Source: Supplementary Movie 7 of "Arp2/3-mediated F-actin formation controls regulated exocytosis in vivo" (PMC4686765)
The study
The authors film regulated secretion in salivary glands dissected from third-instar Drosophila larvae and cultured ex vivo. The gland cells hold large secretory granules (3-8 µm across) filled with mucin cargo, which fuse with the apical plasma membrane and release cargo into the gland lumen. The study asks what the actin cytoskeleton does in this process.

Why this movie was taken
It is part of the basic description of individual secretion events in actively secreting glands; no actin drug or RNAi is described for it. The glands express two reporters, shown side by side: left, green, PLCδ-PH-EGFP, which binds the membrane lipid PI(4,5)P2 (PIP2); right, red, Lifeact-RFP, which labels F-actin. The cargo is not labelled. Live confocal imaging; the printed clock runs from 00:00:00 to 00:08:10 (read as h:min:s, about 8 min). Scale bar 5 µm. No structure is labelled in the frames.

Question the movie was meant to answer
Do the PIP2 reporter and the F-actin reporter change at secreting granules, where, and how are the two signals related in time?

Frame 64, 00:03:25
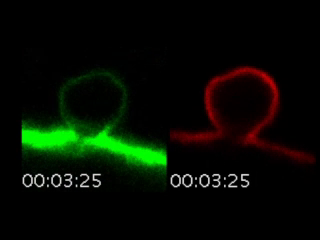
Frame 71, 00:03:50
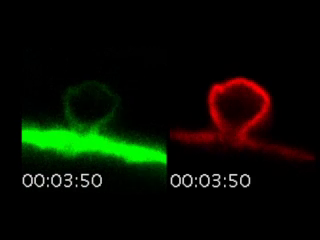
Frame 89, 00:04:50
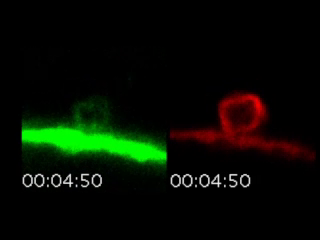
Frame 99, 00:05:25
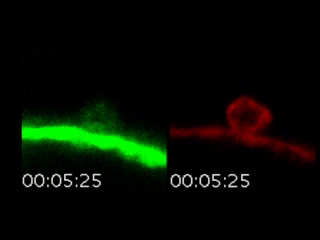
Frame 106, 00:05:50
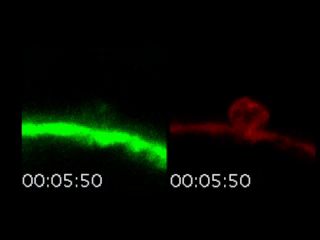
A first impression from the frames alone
PIP2 membrane separates from the F-actin coat and folds inward, apparently starting at the dented shoulder. Seen: until about 03:40 both reporters trace the same outline. From about 04:10 PLCδ-PH-EGFP thickens inward next to the dented shoulder while the opposite side still follows the coat. By 04:25-04:50 it forms a smaller irregular ring around a dark space about 1 µm wide, inside a larger F-actin rim. Established: other work on this gland describes crumpling of the granule membrane. Inference: the coat is not uniformly attached to the membrane, and infolding may start at one weak or over-contracted place. Endocytic tubules or small PIP2-rich vesicles filling the interior would look similar.

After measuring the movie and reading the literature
Granule membrane signal moves inside its actin shell
In the one fly salivary granule filmed, the membrane-lipid signal moved inward and partly filled the interior as the granule shrank, while the surrounding actin stayed a hollow ring; this did not start at one dented spot, and whether the membrane truly folds was not tested.

The decisive tests are missing: no z-stack, no second membrane marker in the same granule, and one granule in one plane. What follows is one case.

A secretory granule that empties through a narrow neck must put its membrane somewhere. At 03:15 both reporters are thin rings with nearly empty interiors. F-actin already lies 0.1-0.35 µm outside PIP2 all round, perhaps an optical offset. As the coat contracts, PIP2 moves inward. By 04:25 the interior/rim ratio is 0.65 for PIP2 and 0.31 for F-actin in the same plane, and the outer-edge gap has grown from about 2 to 5.6-7.5 px on the right and top-right. Background beside the granule is too weak to explain this before about 05:10. A weak PIP2 rim still reaches the coat, so this is not clean detachment.

Could a smaller sphere, cut off-centre, look the same? I simulated it. With the early offset unchanged, smooth shells matched to the actin ring predict interior PIP2 of 0.34-0.46, so geometry explains over half but not all. If the gap itself widened to 5 px, smooth shells reach 0.46-0.68. The data therefore support a widening gap; they do not prove folds. The irregular inner ring and the differences between sectors favour folds, since symmetric shells give neither.

Other evidence is mixed. Integrated PIP2 is roughly constant from 03:55 to 04:50 while area falls, but it had dropped 40% before that. The top-right gap partly closes after 04:40. In Movie 2, a lipid-independent marker forms a thick-walled ring in one clear event of three. Movie 3 was too coarse. No other movie opened pairs membrane with actin.

An origin at the dented shoulder is not supported. The dent is in the actin coat and precedes the shift. All sectors rise together, and the largest inward share is about 60° away from the dent. The left flank stays apposed longest. A local thickening by the dent is visible at 04:05-04:15.

The source paper uses the movie for timing, its figure stops near 03:20, and it describes integration into the apical membrane. Later work on this gland describes actomyosin folding and retaining vesicle membrane: PMC10501449 is nearest, with PMC10038153; both credit Kamalesh et al. 2021, which I could not open. Most likely this is an unreported live example of that known process. What is left as new is only where the gap opens in one granule.

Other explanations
1. Oblique or off-centre optical section of a shrinking granule, including a cut through the neck, as the main cause: about 0.2. For: simulation shows it can supply over half of the interior PIP2, and actin also fills to 0.3. Against: with the early offset it falls short in all matched settings (0.34-0.46 against 0.65) and predicts no sector differences. The simulation assumes spheres and a Gaussian blur; a tilted, dented granule was not simulated.
2. Endocytic tubules or PIP2-rich vesicles: about 0.1. For: would look alike at this resolution. Against: they would be expected outside the coat, in cytoplasm (inference). Untested.
3. PIP2 turnover or probe relocation: about 0.06. For: 40% loss between 03:15 and 03:55, and rim loss top-right. Against: signal rises inside, where the probe needs membrane to bind. Untested.
4. Misregistration, chromatic shift or channel lag: about 0.02. Explains the constant offset, not sector-specific growth; a 1-2 s lag at about 0.2 px/s is under 0.5 px (inferred).
5. Haze from the saturated apical band: not the cause before about 05:10; real at the left base later.

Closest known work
Nearest opened: PMC10501449 (passages read). Same gland; states that actomyosin contraction folds and retains the vesicle membrane ("membrane crumpling"), crediting Kamalesh et al. 2021, with FIB-SEM before and after. Differs: centred on the pore; the passages read show no live PIP2-versus-actin gap by sector.
PMC10038153 (passages read): same gland; wild-type granules lose circularity late in secretion, dependent on myosin II. Differs: traces the Lifeact outline, not membrane inside it.
Kamalesh et al. 2021 (Dev Cell): not found by search and not opened; it may already show membrane folded inside the coat.
PMC4852769 (passages read): myosin 1b/1c link actin coat to vesicle membrane in alveolar cells; different cell, no sector separation in the passages read.
PMC11588341 (passages read): uses a PIP2 reporter to mark fused granules; no folding in the passages read.
PMC4686765: source.
Left as new, at most: the sector-resolved live gap between PIP2 and actin in one granule, greatest away from the coat's dent.

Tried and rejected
Start at the dent: not supported by sector timing, and the coat carries the dent. Exact early superposition: replaced by a constant offset. Filled interior as proof of folding: rejected after simulation. Image-correlation registration: hit its search limit, dominated by the bright apical band. PIP2 peak position alone: unstable once the interior fills, so half-maximum edge, interior/rim ratio and inward fraction were added. Fixed low-threshold edge: mostly small changes on top and right, revealing a residual rim. Cargo-to-coat gap in Movie 3: inconclusive. Duplicate frames exist; one per displayed time used.

